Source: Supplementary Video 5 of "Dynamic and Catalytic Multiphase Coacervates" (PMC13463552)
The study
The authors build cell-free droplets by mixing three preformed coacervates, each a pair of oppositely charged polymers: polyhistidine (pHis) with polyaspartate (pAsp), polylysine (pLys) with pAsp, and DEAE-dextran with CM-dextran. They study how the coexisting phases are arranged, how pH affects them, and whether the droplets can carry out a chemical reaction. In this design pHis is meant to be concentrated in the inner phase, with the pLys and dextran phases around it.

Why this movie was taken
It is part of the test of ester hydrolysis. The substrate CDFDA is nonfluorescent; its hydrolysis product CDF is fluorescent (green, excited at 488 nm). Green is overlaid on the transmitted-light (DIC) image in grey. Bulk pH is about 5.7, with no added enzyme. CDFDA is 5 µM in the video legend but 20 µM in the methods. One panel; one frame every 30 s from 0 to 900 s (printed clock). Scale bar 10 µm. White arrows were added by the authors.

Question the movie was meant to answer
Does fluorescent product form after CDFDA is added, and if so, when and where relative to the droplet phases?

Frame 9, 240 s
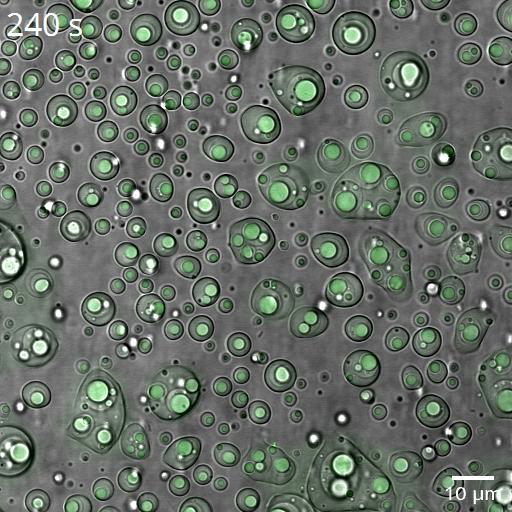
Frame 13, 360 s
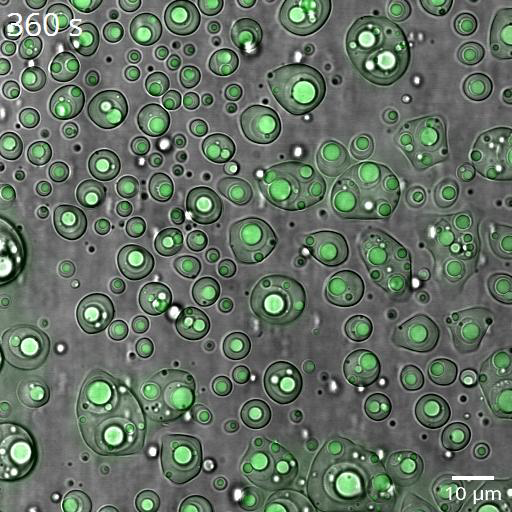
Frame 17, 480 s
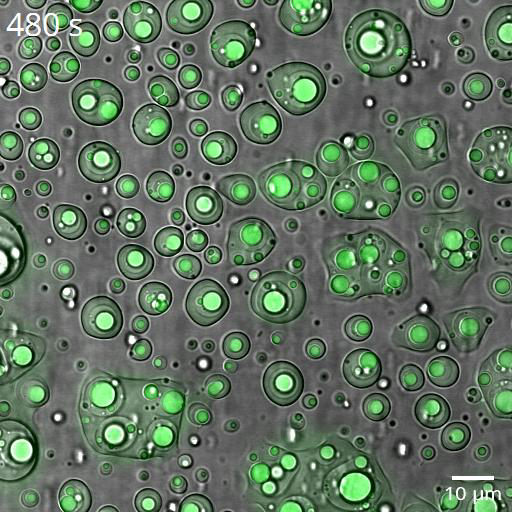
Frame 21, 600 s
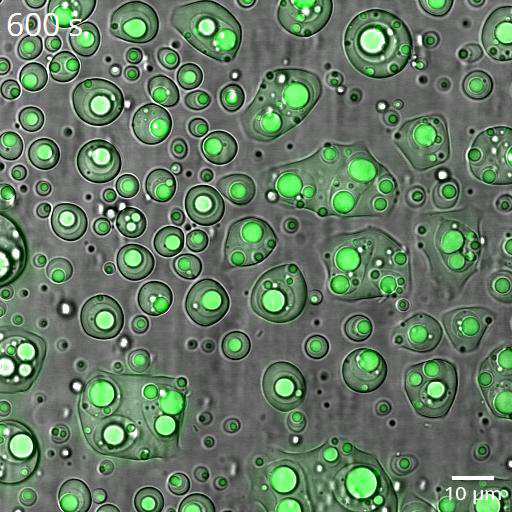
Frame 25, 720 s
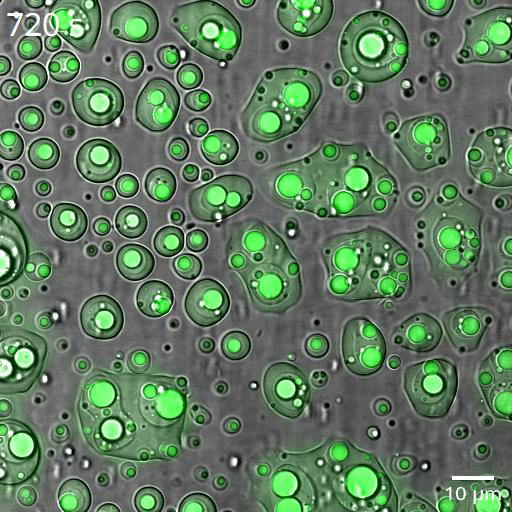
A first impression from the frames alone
Smaller cores carry weaker CDF signal than large cores in the same outer phase. Frames: large cores reach display saturation, while smaller inclusions a few µm wide in the same body stay clearly darker for minutes. Small whole droplets show the same trend. Established: a small dye should usually diffuse across a body this size within seconds to tens of seconds, so simple equilibrium partitioning into one common core phase predicts equal concentration at every size. Inference: either the cores are out of equilibrium (made inside, lost through the surface, so larger cores hold more), or the small inclusions differ in composition, or the optical slice is thicker than the small cores. The first option would bear on the question the movie leaves open, whether CDF forms in the core or is only taken up there.

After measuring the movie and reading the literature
Small cores look dimmer, probably through imaging limits
Small inner cores do look dimmer green than large ones, but labelled polyhistidine, which is not a reaction product, shows a similar size trend, and video compression alone dims the smallest cores, so the trend cannot show where the product is made.

The droplets hold polyhistidine-rich cores inside softer outer bodies, and green product builds up in the cores. First, what could not be done: no z-stack, no premade product sorted by core size, and no polyhistidine label in this sample. The cause is therefore inferred.

What is seen. Small cores are dimmer. In frame 13, 41 of 44 small cores had less than 0.9 of the signal of a nearby large core in continuous green surroundings; in frame 9, 53 of 61, so 8 did not. Same-body membership was judged by a signal threshold. Diameter and signal correlate at rho 0.63-0.67 before clipping. The second product movie, si_008, agrees with 95 of 124, 77 of 94 and 41 of 53 pairs.

The attractive reading is that product made in a core leaks through its surface, so small cores retain less. Labelled polyhistidine, a core component, tests this partly. Reduced to the same pixel size and compressed, it is dimmer in small cores too: 34 of 37, 33 of 35 and 6 of 7 pairs in the last frames tested of the three label movies. Its pooled si_005 curve is close to the product curve below 2.5 µm. This meets the first reader's condition for an optical or compositional cause, but cannot tell those two apart: without compression the label deficit persists (39 of 39 and 6 of 8 at frame 31).

Imaging can supply such a trend. Simulated compression halves the signal of uniform discs of 0.9-1.5 µm and spares those above 2.5 µm. A thick optical slice could give the rest, with free parameters. Signal at fixed size goes with DIC appearance (partial rho 0.30-0.45), but edge sharpness shows nothing, so the focus part is unproven.

Against my reading: product is 10-20% below the si_005 label at 2.5-3.5 µm; the label movies differ from each other, in pH and in zoom; one tracked small core stalls while large ones rise; the smallest tracked group loses slightly (-0.06±0.03, n=5); and the frame 5 population trend is weaker. For it: the other tracked groups do not fall (n=9, 10), and one core profile in Fig. 6c is flat, unlike slow internal diffusion.

Figs 5 and 6 and SI Fig. 25 show these experiments without any size plot. Fig. 5b shows small bright cores at pH 5.7, by eye. The nearest other paper opened, PMC11026464, measures rates against condensate size, not product per core.

Conclusion: the appearance is real and most likely imaging (65%), with composition (20%) and surface loss (10%) open. Raw z-stacks normalised to labelled polyhistidine would decide.

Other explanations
(a) Small cores differ in composition (less pHis), hence less CDF: about 20%. For: one cause covers both labels, and survives without compression. Against: in si_005 unencoded frames small cores at p90 reach 0.92-0.97 of large ones; compression and slice are sufficient in models. Not separable here. (b) Made inside and lost through the surface: about 10% as main cause. For: direction of trend; core signal stays about 5-6 times the outer-phase signal, whereas Fig. 5c gives about 1.5-fold to the outer and 6-fold to the middle phase, so outer-phase equilibrium is not shown; the 1.8 µm core stalls while large cores rise; the smallest tracked group loses 0.06±0.03 in ratio (n=5). Against: pHis trend; other tracked groups do not fall (+0.07±0.05, n=9; +0.03±0.02, n=10); ratios do not start near 1 (4 large cores only). One core profile in Fig. 6c is flat, not domed, against slow internal diffusion but not against a surface barrier. (c) Saturation alone: rejected, trend precedes clipping. (d) DIC leakage: no sign in the synthetic null.

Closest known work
PMC13463552 (source, opened): same movie; product localises to pHis cores; no size analysis. PMC11026464 (opened in passages): enzymatic condensates across sizes, with larger rate enhancement in smaller assemblies; same question of size and activity, but nm-to-µm bulk rates, not per-core product brightness. Seen in search only: PMC8580480 (diffusive exchange in condensates), PMC11935062 (confocal depth resolution). That objects thinner than the optical slice read dim is established knowledge. What is left as new: only a measured size trend in these movies, with no biological claim.

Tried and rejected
Edge sharpness as focus cue: no relation. Backward tracking to onset: 36 cores, only 4 large. DIC-ring diameter: unreliable above 3 µm. Weaker trend at frame 5 in the population bins (1.5-2 µm 0.7 of large) would favour surface loss; backward tracks did not repeat it (0.47 for 1.6-2 µm at frame 6, n=4), but numbers are small. Fusion events not measured: 30 s sampling and clipping. The JPEG simulation imitates, and is not, the movie's codec.

